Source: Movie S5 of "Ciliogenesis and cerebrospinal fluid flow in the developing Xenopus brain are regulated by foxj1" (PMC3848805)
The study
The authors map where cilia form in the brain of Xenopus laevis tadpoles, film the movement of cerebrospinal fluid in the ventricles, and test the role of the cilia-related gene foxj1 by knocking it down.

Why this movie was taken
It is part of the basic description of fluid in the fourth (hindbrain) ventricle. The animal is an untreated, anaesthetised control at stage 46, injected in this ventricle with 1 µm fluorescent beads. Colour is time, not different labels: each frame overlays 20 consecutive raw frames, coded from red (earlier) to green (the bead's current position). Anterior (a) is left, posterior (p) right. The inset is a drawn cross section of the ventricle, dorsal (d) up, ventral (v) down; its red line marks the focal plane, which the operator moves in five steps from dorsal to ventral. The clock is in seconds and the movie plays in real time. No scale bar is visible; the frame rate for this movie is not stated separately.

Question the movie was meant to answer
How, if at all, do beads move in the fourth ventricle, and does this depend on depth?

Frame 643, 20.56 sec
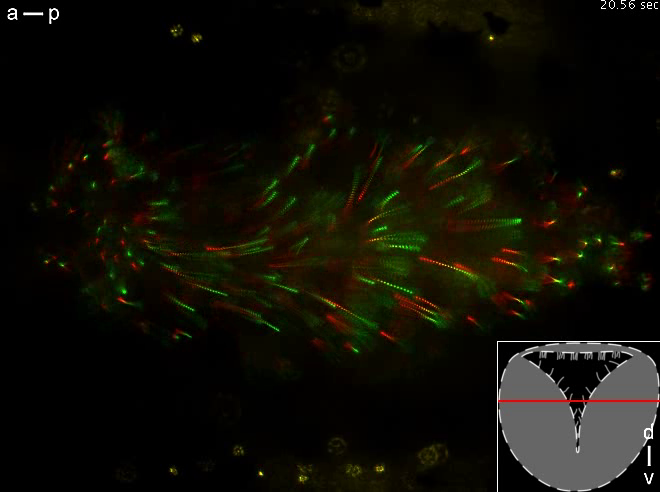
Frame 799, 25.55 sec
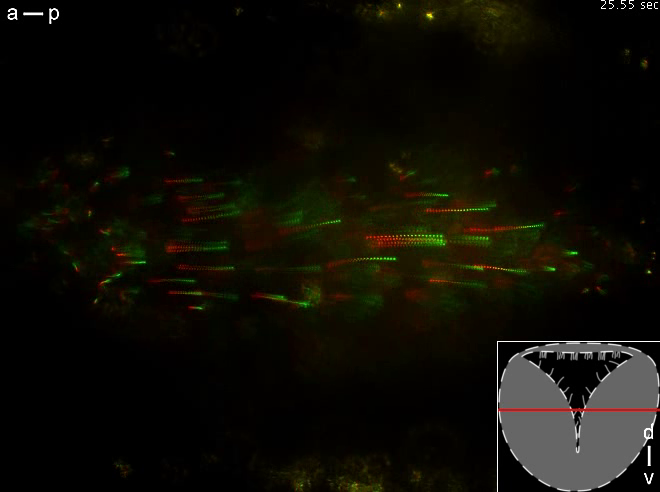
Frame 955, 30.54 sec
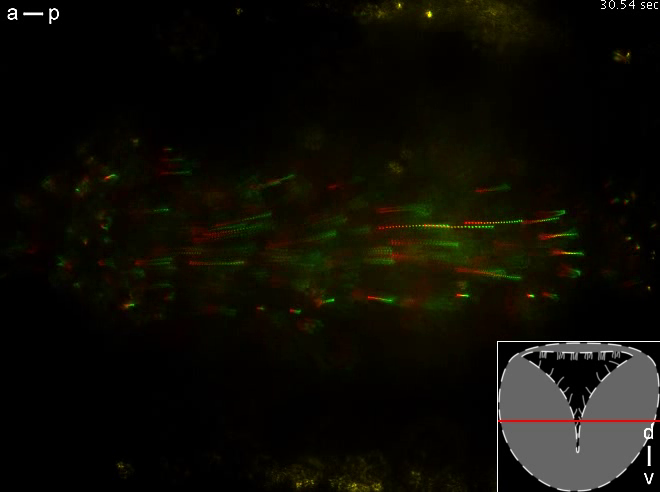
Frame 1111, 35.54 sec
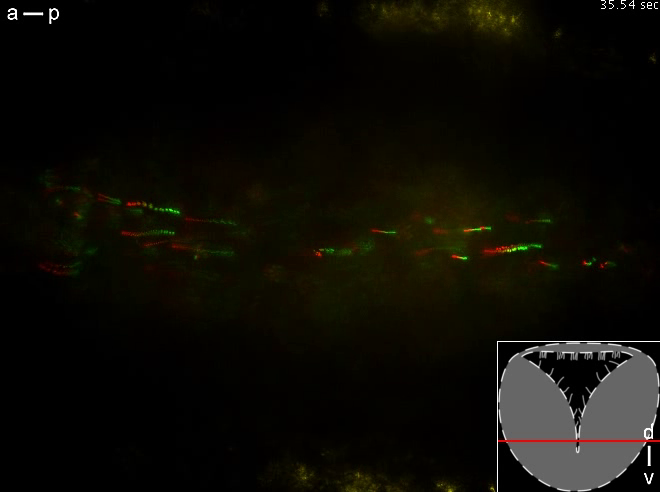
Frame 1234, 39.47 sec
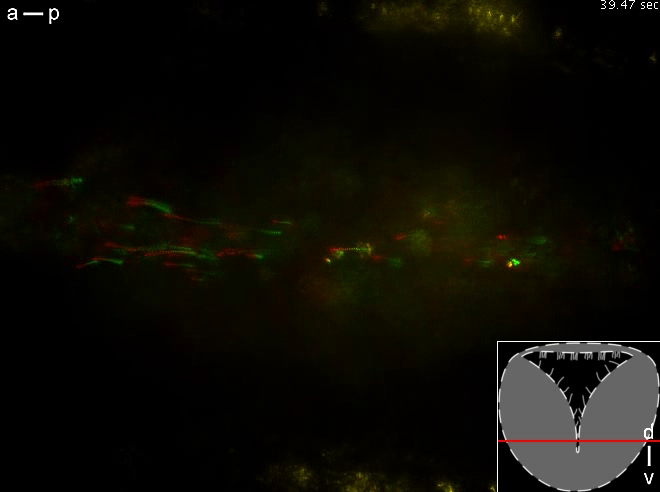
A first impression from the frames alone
Beads are stirred beside one wall while midline beads stay smooth. Seen: beads travelling posteriorward along side B take short, tight, kinked steps and make a small tangled loop (frames 811, 846, 916), while midline beads at the same time draw straight, regular trails. Whole-tissue shaking would affect all beads. The opposite margin shows no equally clear example. Inference: a local oscillating source, most simply single beating wall cilia, stirs the near-wall layer; the bead wobble could act as a readout of cilia that are not themselves visible. Wall cilia are drawn in the inset, but their local action is not described in the background.

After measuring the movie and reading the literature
Beads bend at fixed spots along hindbrain wall
In one living tadpole, beads drifting backward beside one wall of the hindbrain ventricle tend to bend at the same three places, for a cause that was not tested, while most of the apparent tangles and loops are overlapping trails or out-of-focus beads.

Limits first: beads were not counted by a tracker at each bend, the pixel scales of the two movies could not be matched, and no movie stops the wall cilia. The cause is therefore untested.

The first reader saw beads beside one wall kink and loop while midline beads ran straight, and proposed stirring by single wall cilia.

The loops are mostly display. At frame 811 two trails appear to cross a speckled yellow object. Its pattern persists from frame 847 to 904, though it matches frame 823 poorly, and its colour shows no movement in the four clean frames measured. The ring at frames 859-931 is red behind and green ahead in 5 of 6 frames measured, as for a drifting out-of-focus bead, not an orbiting one. Similar stationary rings occur in control and foxj1 morphant panels of Movie S7. Typical wall roughness, 0.20 px, equals midline roughness, 0.18 px. Side B does have more rough trail-frames: 33, against 22 at the midline and 0 on side A, largely merged trails and short bends.

The bends stay in place. On side B they lie near x=305, 401 and 497. In 15-frame epochs the turn has the expected sign in 9 of 9 at the first site and 8 of 10 near the second; between sites, in 1 of 8, 1 of 12 and 0 of 3. These epochs share beads and the sites were chosen after viewing. By eye, 3 of 3 beads turn at the third site; at the second, 3 turn and at least 2 pass nearly straight. One of the 3 beads at the third site makes a W-shaped path, just after the window; it is the only good candidate for active stirring.

Several measurements speak against a segmental wall pattern. Midline slopes repeat even better (r 0.77-0.88 against 0.50-0.71) and have weak minima at three of the four places. Side A matches clearly at one site only; the two walls mirror each other weakly (r 0.25). Bead speed does not dip at the bends.

The source paper shows long monocilia at rhombomere boundaries (Figs 3 and 6) and states that explant wall flow is interrupted there. Explant boundaries lie 90 and 102 px apart, similar to the bends but on an unmatched scale. Passive wall shape is about as likely as cilia.

What is left is a possible in vivo counterpart of the explant result, in one animal. I did not find it in passages read from PMC3350447 and PMC6470164 or in four searches. The test is to mark boundaries in the intact animal and repeat with boundary cilia stopped.

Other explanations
Passive wall shape or the general streamline field: about 40%. For: bends are mostly smooth, midline slopes are also position-locked with weak minima at 3 of the 4 places. Against: W-shaped path of 1 bead.
Stuck object as obstacle: about 10% as the whole account. It lies at x~310; none seen at 401 or 497 on side B.
Local oscillating cilia stirring the layer, as first proposed, for the cited events: about 15%. Against: median roughness equals midline, loops otherwise explained. For: excess rough tail on side B (33 trail-frames against 0 on side A) and the W path.
Whole-tissue shaking: unlikely, stuck object D keeps its pattern, r 0.89-0.97.
Brownian motion: may roughen slow beads but would not place bends at shared sites (inference).

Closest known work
Nearest: PMC3848805 (source, opened): wall flow interrupted at rhombomere-boundary cilia in opened explants. Left as new: only fixed bends beside one wall in the intact ventricle, cause unknown, one animal.
PMC3350447 (opened, passages): Xenopus st 47-49; beads move along fourth-ventricle walls ventral to dorsal; small beads attached to cilia made single cilia visible in the wall of the ventricle, near the first reader's readout idea. No segmental bends in the passages read.
PMC6470164 (opened, passages): OCT tracking, two rhombencephalic flow fields; cites cilia dominating near-wall flow. No segmental bends in the passages read.
PMC7731788, PMC11870595 (not opened, search openings only): cilia-driven Xenopus CSF flow; mosaic of microflows on lateral ventricle walls.

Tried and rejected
General near-wall wobble: medians equal to midline. Orbiting bead: hue follows drift in 5 of 6 frames. Bead flicking on a cilium at x~310: disfavoured by yellow, persistent speckle in 847-904, not excluded at other frames. Speed dips at bends: not found, side B is fastest at x~312. Mirror symmetry of the walls: weak, r 0.25. Wobble frequency: not recoverable. Side-A slope spike at x~394: rejected, stuck beads lie there.

